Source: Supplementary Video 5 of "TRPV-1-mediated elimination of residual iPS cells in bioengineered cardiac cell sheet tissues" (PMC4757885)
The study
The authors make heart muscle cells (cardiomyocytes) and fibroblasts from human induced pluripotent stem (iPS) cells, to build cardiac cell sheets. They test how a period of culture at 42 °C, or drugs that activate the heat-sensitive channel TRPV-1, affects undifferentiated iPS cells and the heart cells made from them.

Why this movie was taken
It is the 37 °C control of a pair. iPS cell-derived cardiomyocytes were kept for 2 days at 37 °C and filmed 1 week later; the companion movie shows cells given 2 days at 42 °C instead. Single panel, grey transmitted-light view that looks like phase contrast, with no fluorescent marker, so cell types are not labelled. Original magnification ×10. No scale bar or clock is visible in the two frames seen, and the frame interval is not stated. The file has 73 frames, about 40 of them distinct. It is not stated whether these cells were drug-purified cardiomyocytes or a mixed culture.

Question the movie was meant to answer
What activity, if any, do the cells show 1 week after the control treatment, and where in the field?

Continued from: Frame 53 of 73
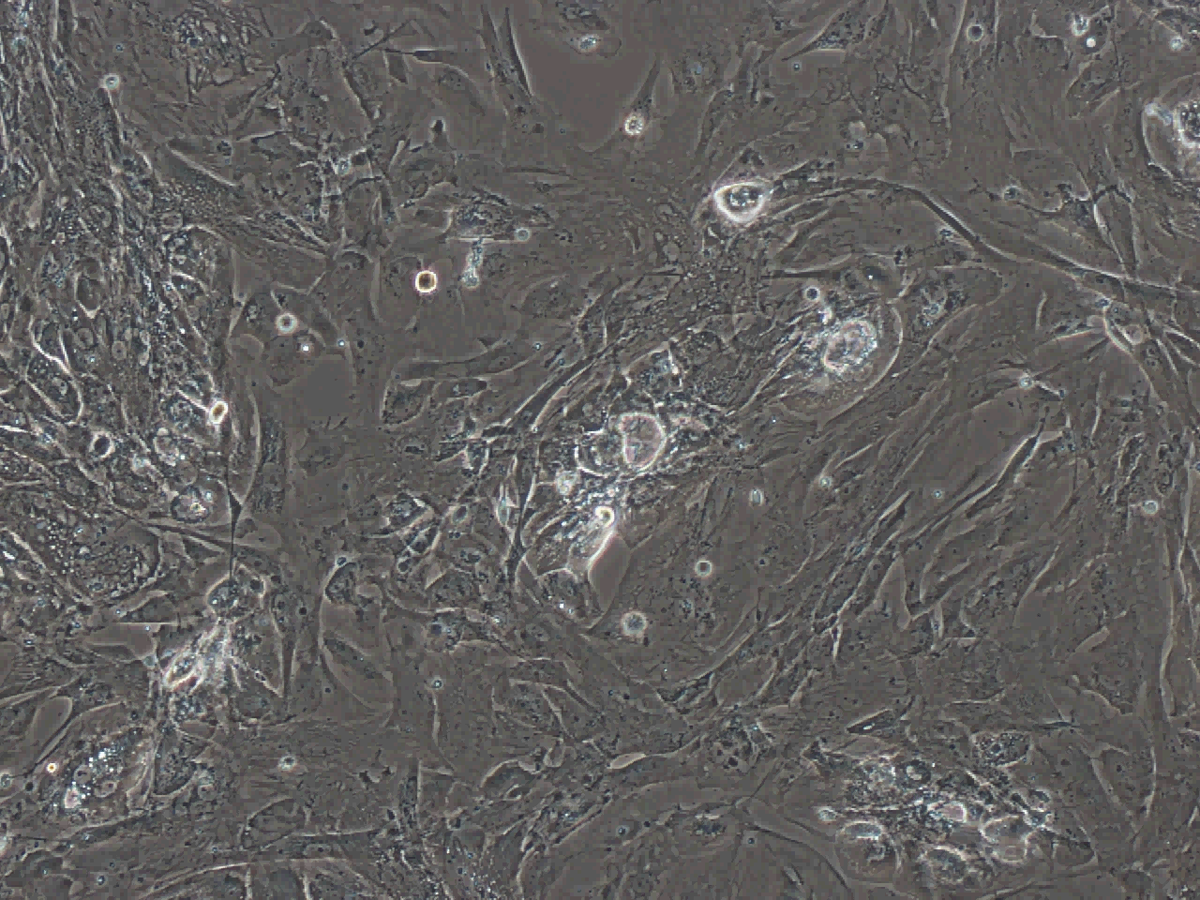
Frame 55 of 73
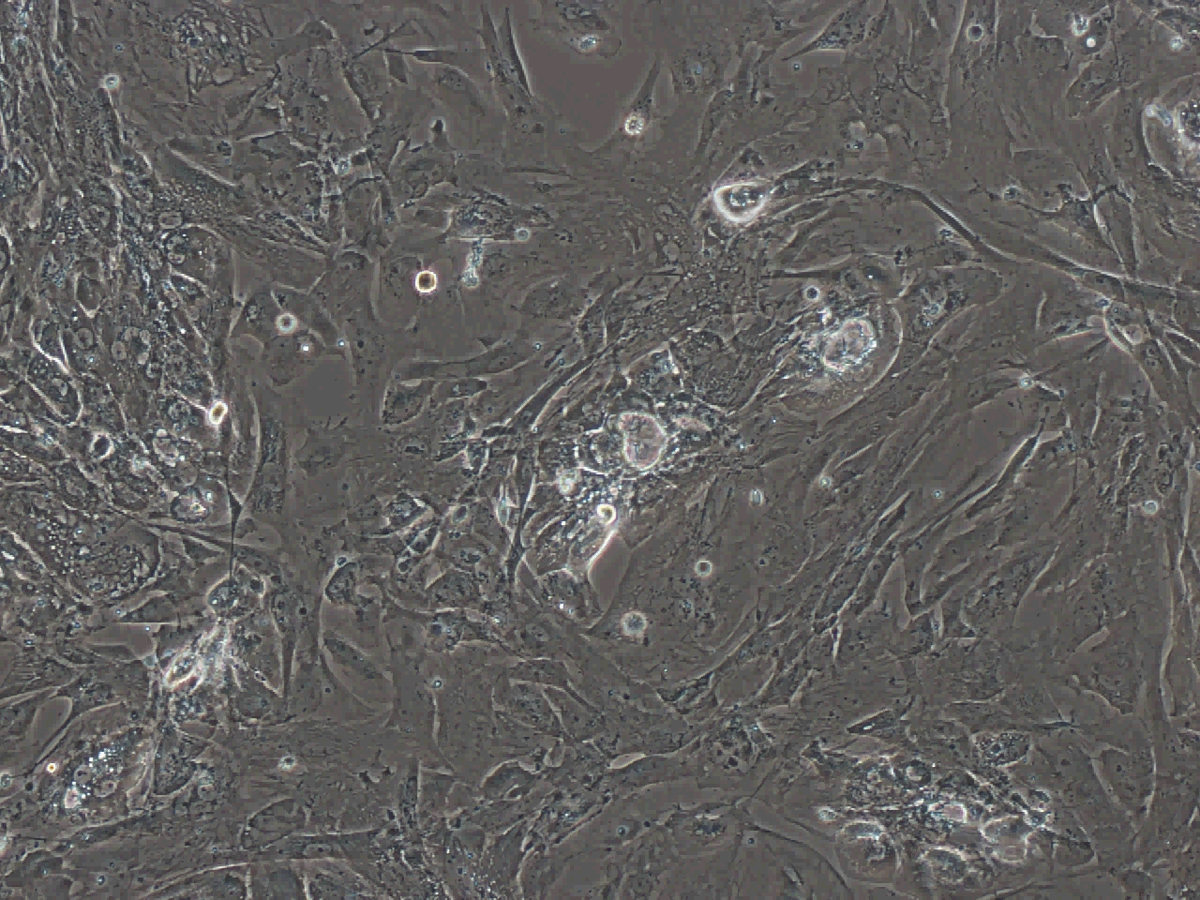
The fourth beat is held briefly and then relaxes. All the clusters stay near full shortening for one frame, then recoil quickly, and by the end of the interval the colony and the rounded body's cluster have lost most of their displacement. The rounded body broadens and regains the corner on its side, the ring-shaped bright cell returns toward its resting outline, and the colony's border cell moves back outward.

Release is uneven in the way seen before: the rimmed central cluster, the bright cell at the strand's head and the lower-edge cluster trail the colony, the margin cluster has relaxed only about half way, and the corner cluster below the colony remains fully displaced. Cells sharing one trigger can still differ in how fast they clear calcium or how stiffly they are anchored.

The near-plateau before relaxation suggests that force is sustained for about a frame after shortening ends. Flat neighbours and the tapered strand show neither pull nor recoil.

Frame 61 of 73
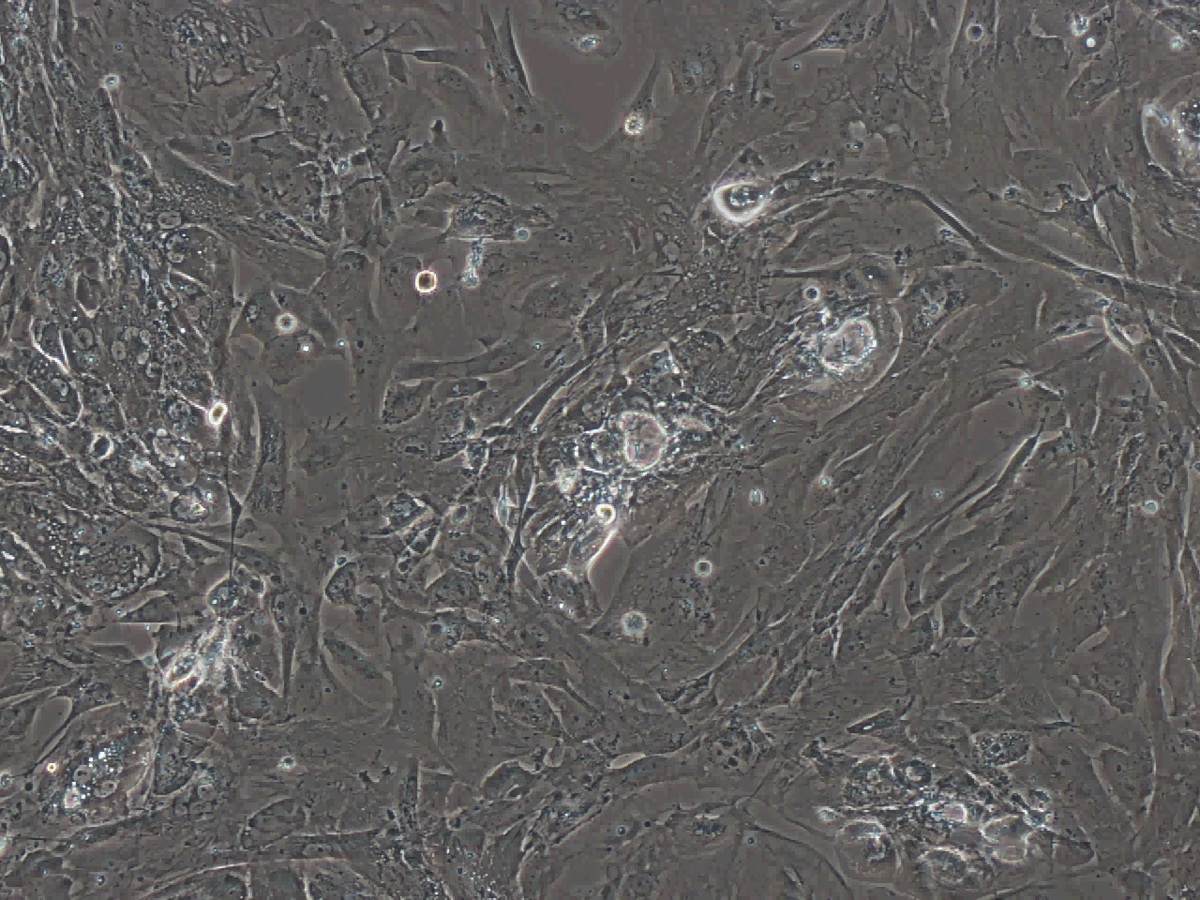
The culture returns to diastole. The last part of the fourth beat relaxes within the first frames, and no cluster shortens again before the interval ends. The rounded body keeps its broad shape with the corner on its side, the granular mass in the rimmed cluster sits in its resting place, and the dense colony and its border cell are still. The corner cluster below the colony recoils gradually through the pause, as after every beat so far.

The cardiomyocytes are probably in their resting phase, with low cytosolic calcium and little myosin bound to actin, while spontaneous inward currents slowly depolarise them. The movie sees only shape, so calcium and voltage changes leading up to the next beat are invisible.

The bright body on the margin cluster continues its slow creep toward the middle of the field, independent of the beat. Flat cells, gap margins and the tapered strand remain in place.

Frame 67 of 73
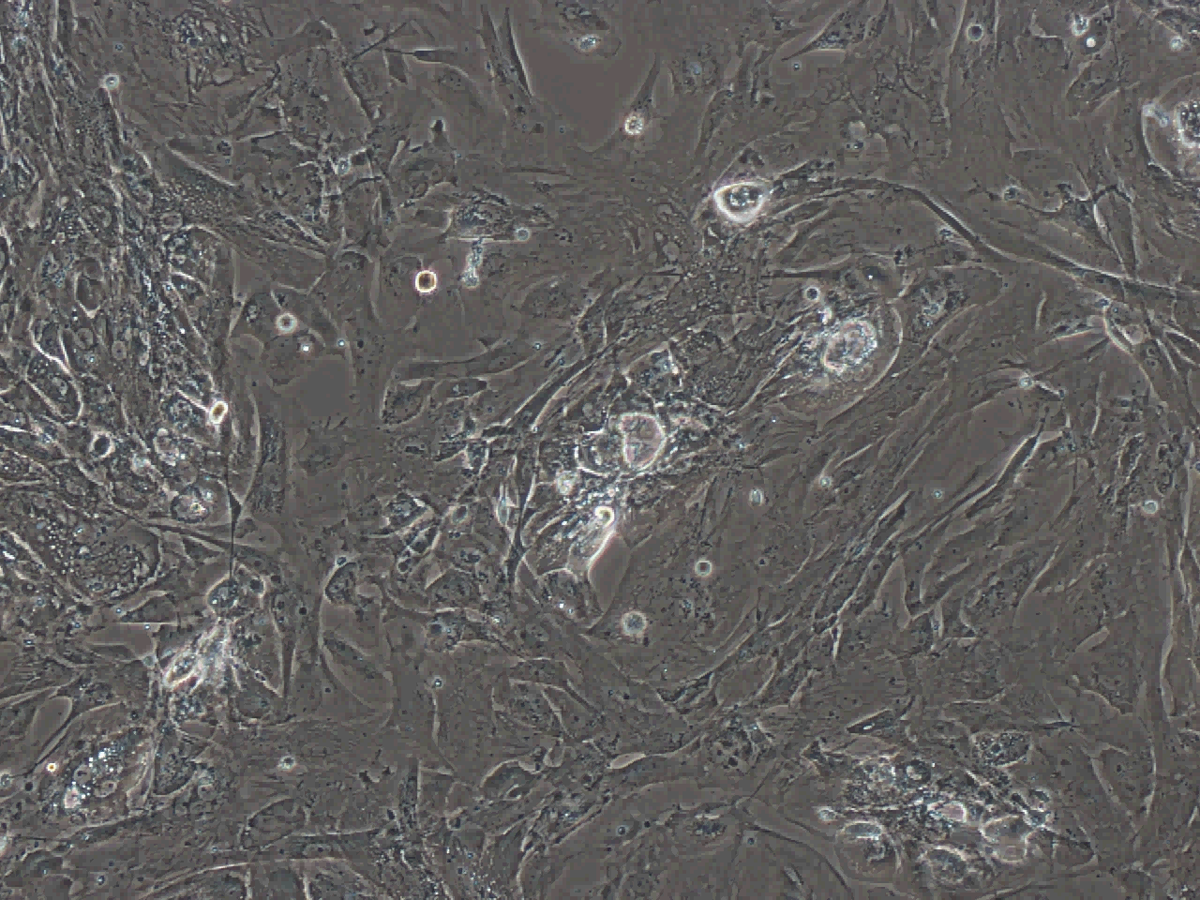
The fifth beat appears after the pause, 15 frames after the fourth began. In one frame the dense colony, both central clusters, the bright cell at the strand's head and the clusters near the lower edge and at the field margin go from rest to full or nearly full shortening. The large rounded body becomes narrower and smoother on its side, the ring-shaped bright cell is drawn toward the curved edge beneath it, and the colony's border cell is pulled inward.

Four successive intervals of 14, 14, 14 and 15 frames describe a regular spontaneous rhythm, with the one-frame difference no larger than the sampling can resolve. The same clusters respond every time and with a similar stroke, so independent pacemakers drifting in and out of step are unlikely. One leading group with gap-junction spread to the others is the simplest explanation.

The tapered strand, gap cells and loose round cells hold still, so the flat, fibroblast-like neighbours are not visibly shortening or being pulled.

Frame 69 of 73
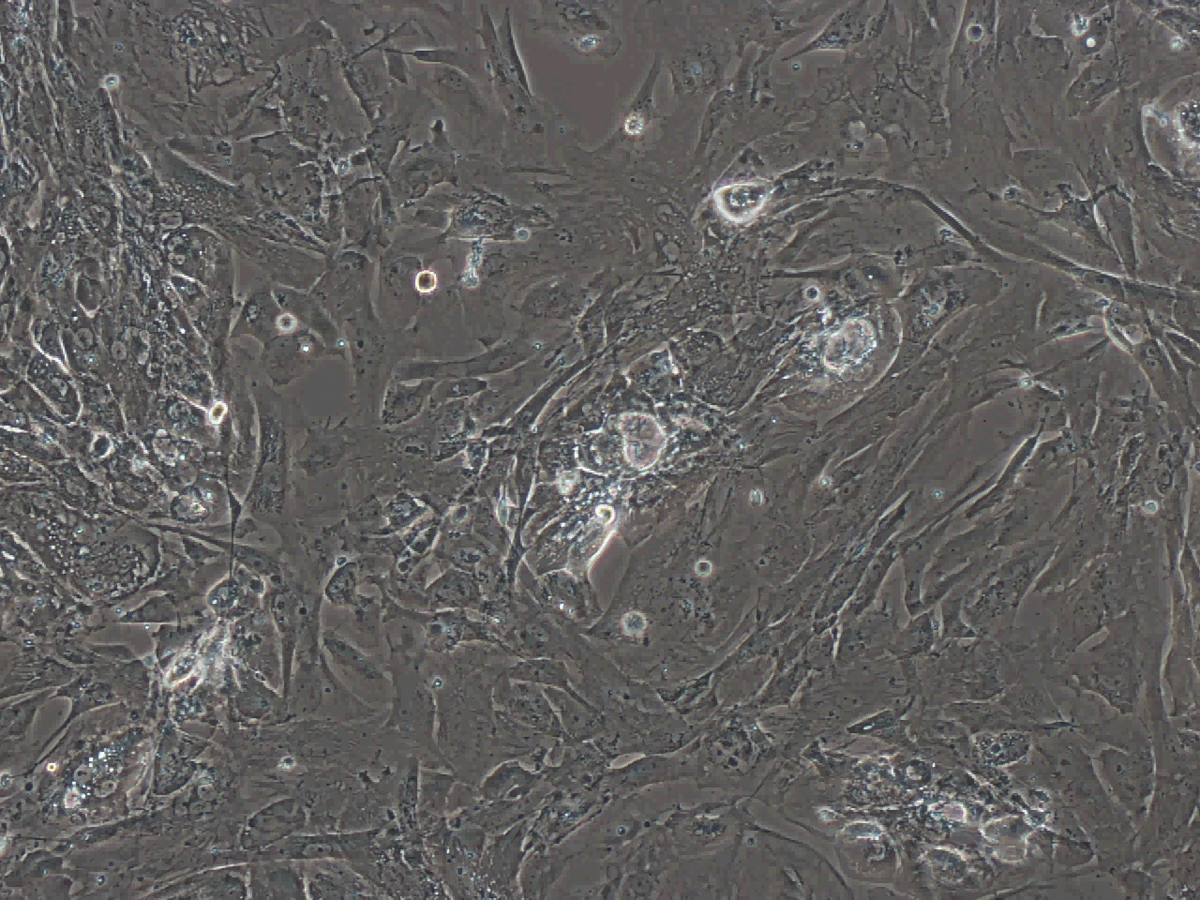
The fifth beat is held for a frame and then begins to relax. The clusters stay close to full shortening at first; in the next frame the dense colony has lost more than half of its displacement and the two central clusters, the bright cell at the strand's head and the lower-edge cluster roughly a third to a half. The rounded body is broadening again but has not reached its resting position, and the border cell is swinging back with the colony.

Relaxation is again fastest in the colony, while the granular cells of the margin cluster and the corner cluster below the colony remain displaced. As calcium is cleared and myosin releases actin, elastic attachments pull the cells back, at a speed that also depends on how each cluster is anchored.

The shared stroke and hold, followed by recoil at differing speeds, match the earlier beats. The tapered strand and flat cells around the gap stay put, so the force remains local.

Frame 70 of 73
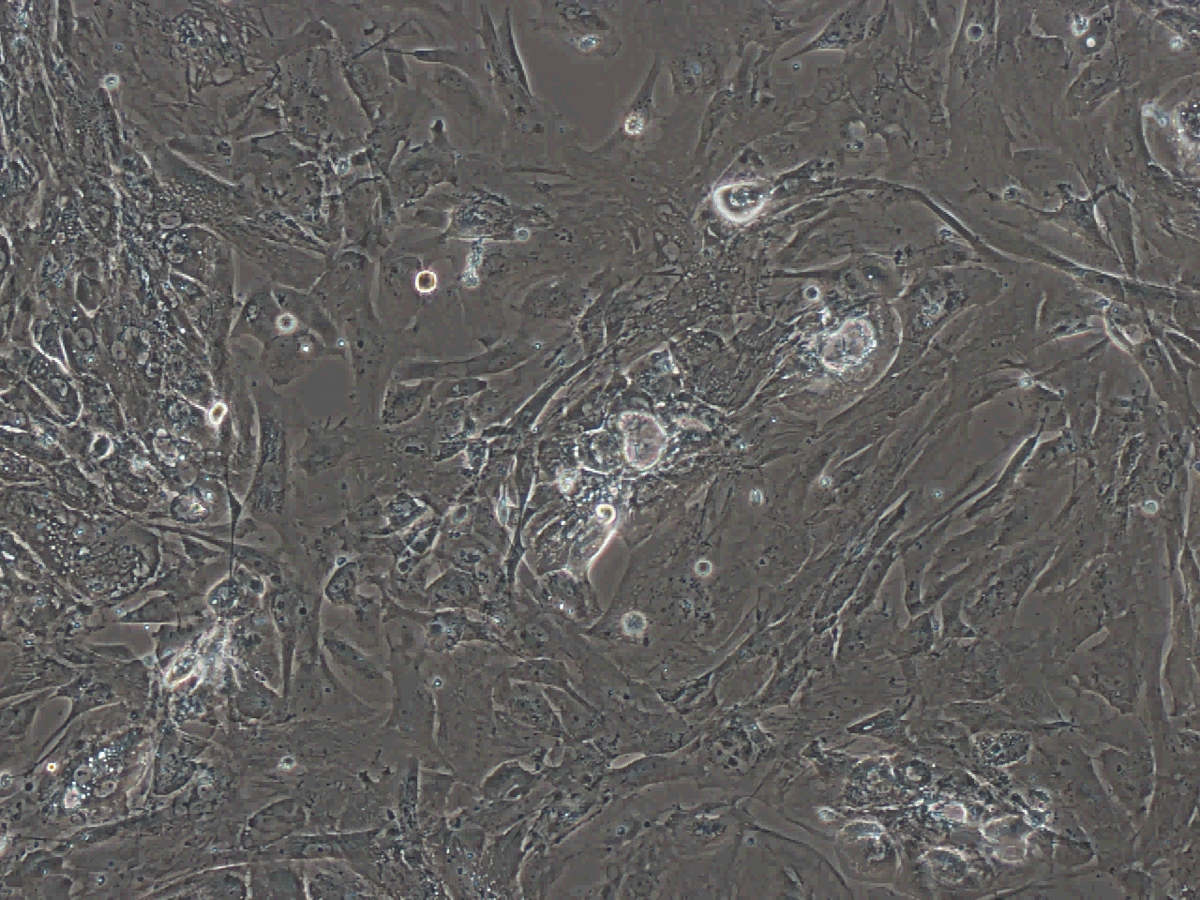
The fifth beat finishes most of its relaxation in this single frame. The dense colony and both central clusters lose nearly all of their remaining displacement, the rounded body settles into its broad resting shape, and the colony's border cell returns to its place. The bright cell at the strand's head and the clusters at the lower edge and field margin keep a small residue, and the corner cluster below the colony is still pulled over.

From first shortening to near-complete recovery the beat has taken about four frames, leaving roughly ten of every fourteen for rest. That proportion favours slow pacemaking as the limit on rate, since the contractile cycle itself is over long before the next beat.

The tapered strand, the long cells around the bare gap and the flat cells between the clusters hold their places, so the recoil, like the pull, stays within the thick clusters.

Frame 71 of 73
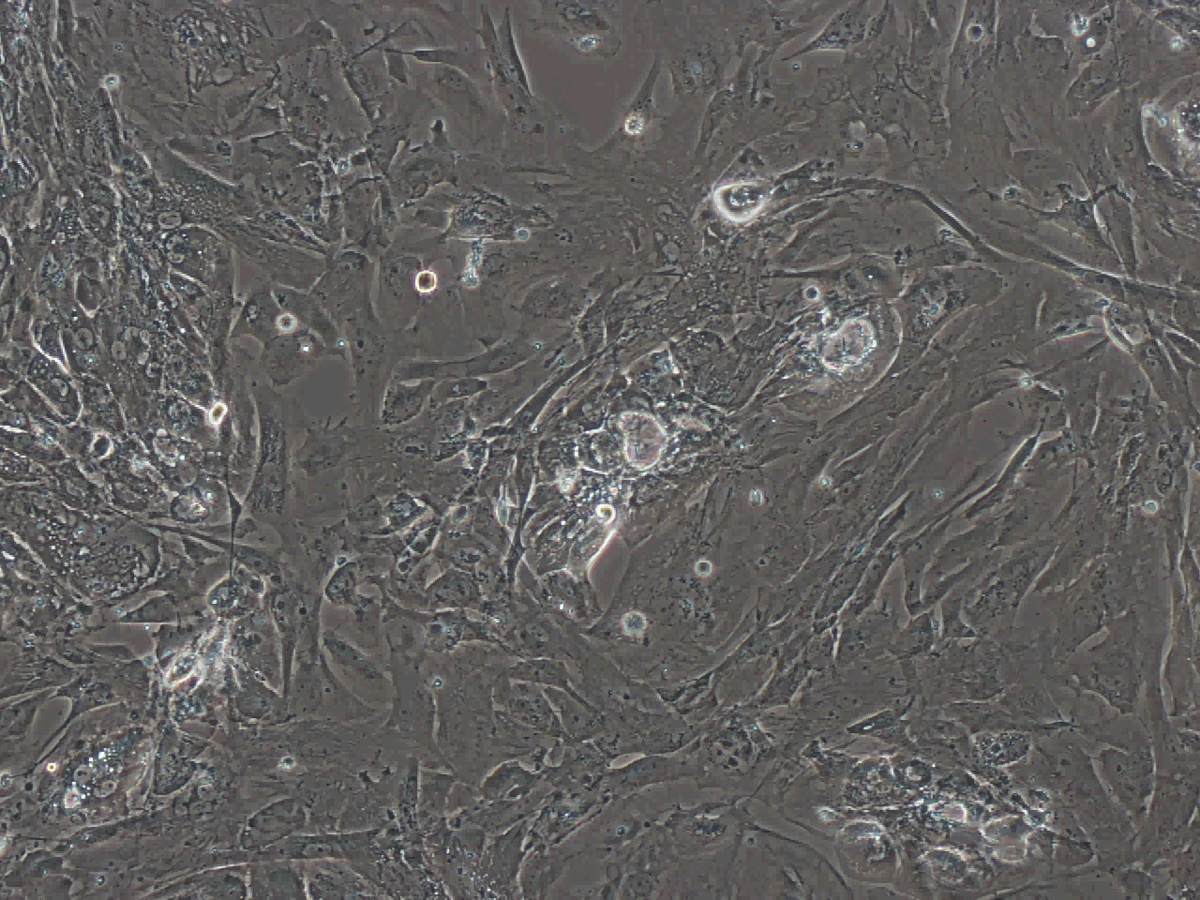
The culture is at rest after its fifth beat, and no cell group contracts over this single-frame step. In the central clusters the rounded body stays broad and the ring-shaped bright cell distinct, while the dense colony and its border cell hold their resting positions. The cardiomyocytes are probably in diastole, with low cytosolic calcium and little myosin pulling on actin.

The only remaining movement is slow recoil of the small corner cluster below the colony, which has trailed the others after each beat. Passive recovery of stretched cells or a prolonged contraction there would look the same without a calcium or voltage signal.

This stillness is the expected gap between beats, because the clusters have paused in the same way after every previous contraction. It says nothing against spontaneous activity and is too short to measure the next interval.

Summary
One week after the 37 °C control treatment, the iPS cell-derived cardiomyocytes beat spontaneously, regularly and together. Five beats begin at frames 10, 24, 38, 52 and 67, about one every 14 frames. In each, the dense colony on the left, both central clusters, the bright cell at the head of the long strand, the lower-right cluster and the cells at the upper right margin start within the same frame. Shortening takes one or two frames and is held briefly, and most of the relaxation takes two or three; rest fills the remainder. The stroke is small: the large rounded body moves by about a twentieth of its width, with similar displacement each time. Flat, fibroblast-like cells and the bare gap stay still, and the tapered strand does not visibly move.

In such cells generally, spontaneous depolarisation brings calcium entry and release, myosin pulls on actin, and calcium clearance allows recoil. The movie shows only the motion. The abrupt swing of the bright body at the upper right margin at frames 4 and 5 was passive, because the whole field was jolted then; its later creep toward the middle is drift.

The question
The movie answers it well. The activity is rhythmic, synchronous beating in the thick, granular clusters, strongest in the dense colony and the central cluster with the rounded body, weaker in the other clusters, and absent from the flat cells. Onset intervals of 14, 14, 14 and 15 frames show a steady rhythm, but beats per minute need the frame interval. The 42 °C companion also beats, about every 12 frames; one field each and unconfirmed frame rates do not show a temperature effect.

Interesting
First, separate clusters keep one rhythm across cells that do not move. Conduction through flat cells is a good explanation, since fibroblasts can link cardiomyocytes electrically in culture while slowing the signal (PMC3123623). Thin cardiomyocyte bridges or paths outside the field are alternatives. I am confident of the synchrony, less so of its route. Fast voltage imaging with a gap-junction blocker would test it.

Second, the small corner cluster below the colony moves about one frame late and recoils slowly after every beat, while the colony is furthest along when an upstroke is caught early. This could be conduction delay, slower calcium handling or passive dragging. My confidence in the lag is moderate and in its cause low. Calcium imaging together with traction force mapping would separate these.

Third, the large rounded body is carried toward one end of its cluster, where cells converge, and returns each time. It is probably a passive cyst or swollen cell moved by contracting neighbours, but its identity is a guess. Confocal stacks with troponin T, membrane and viability dyes would show what it is and which cells pull it.

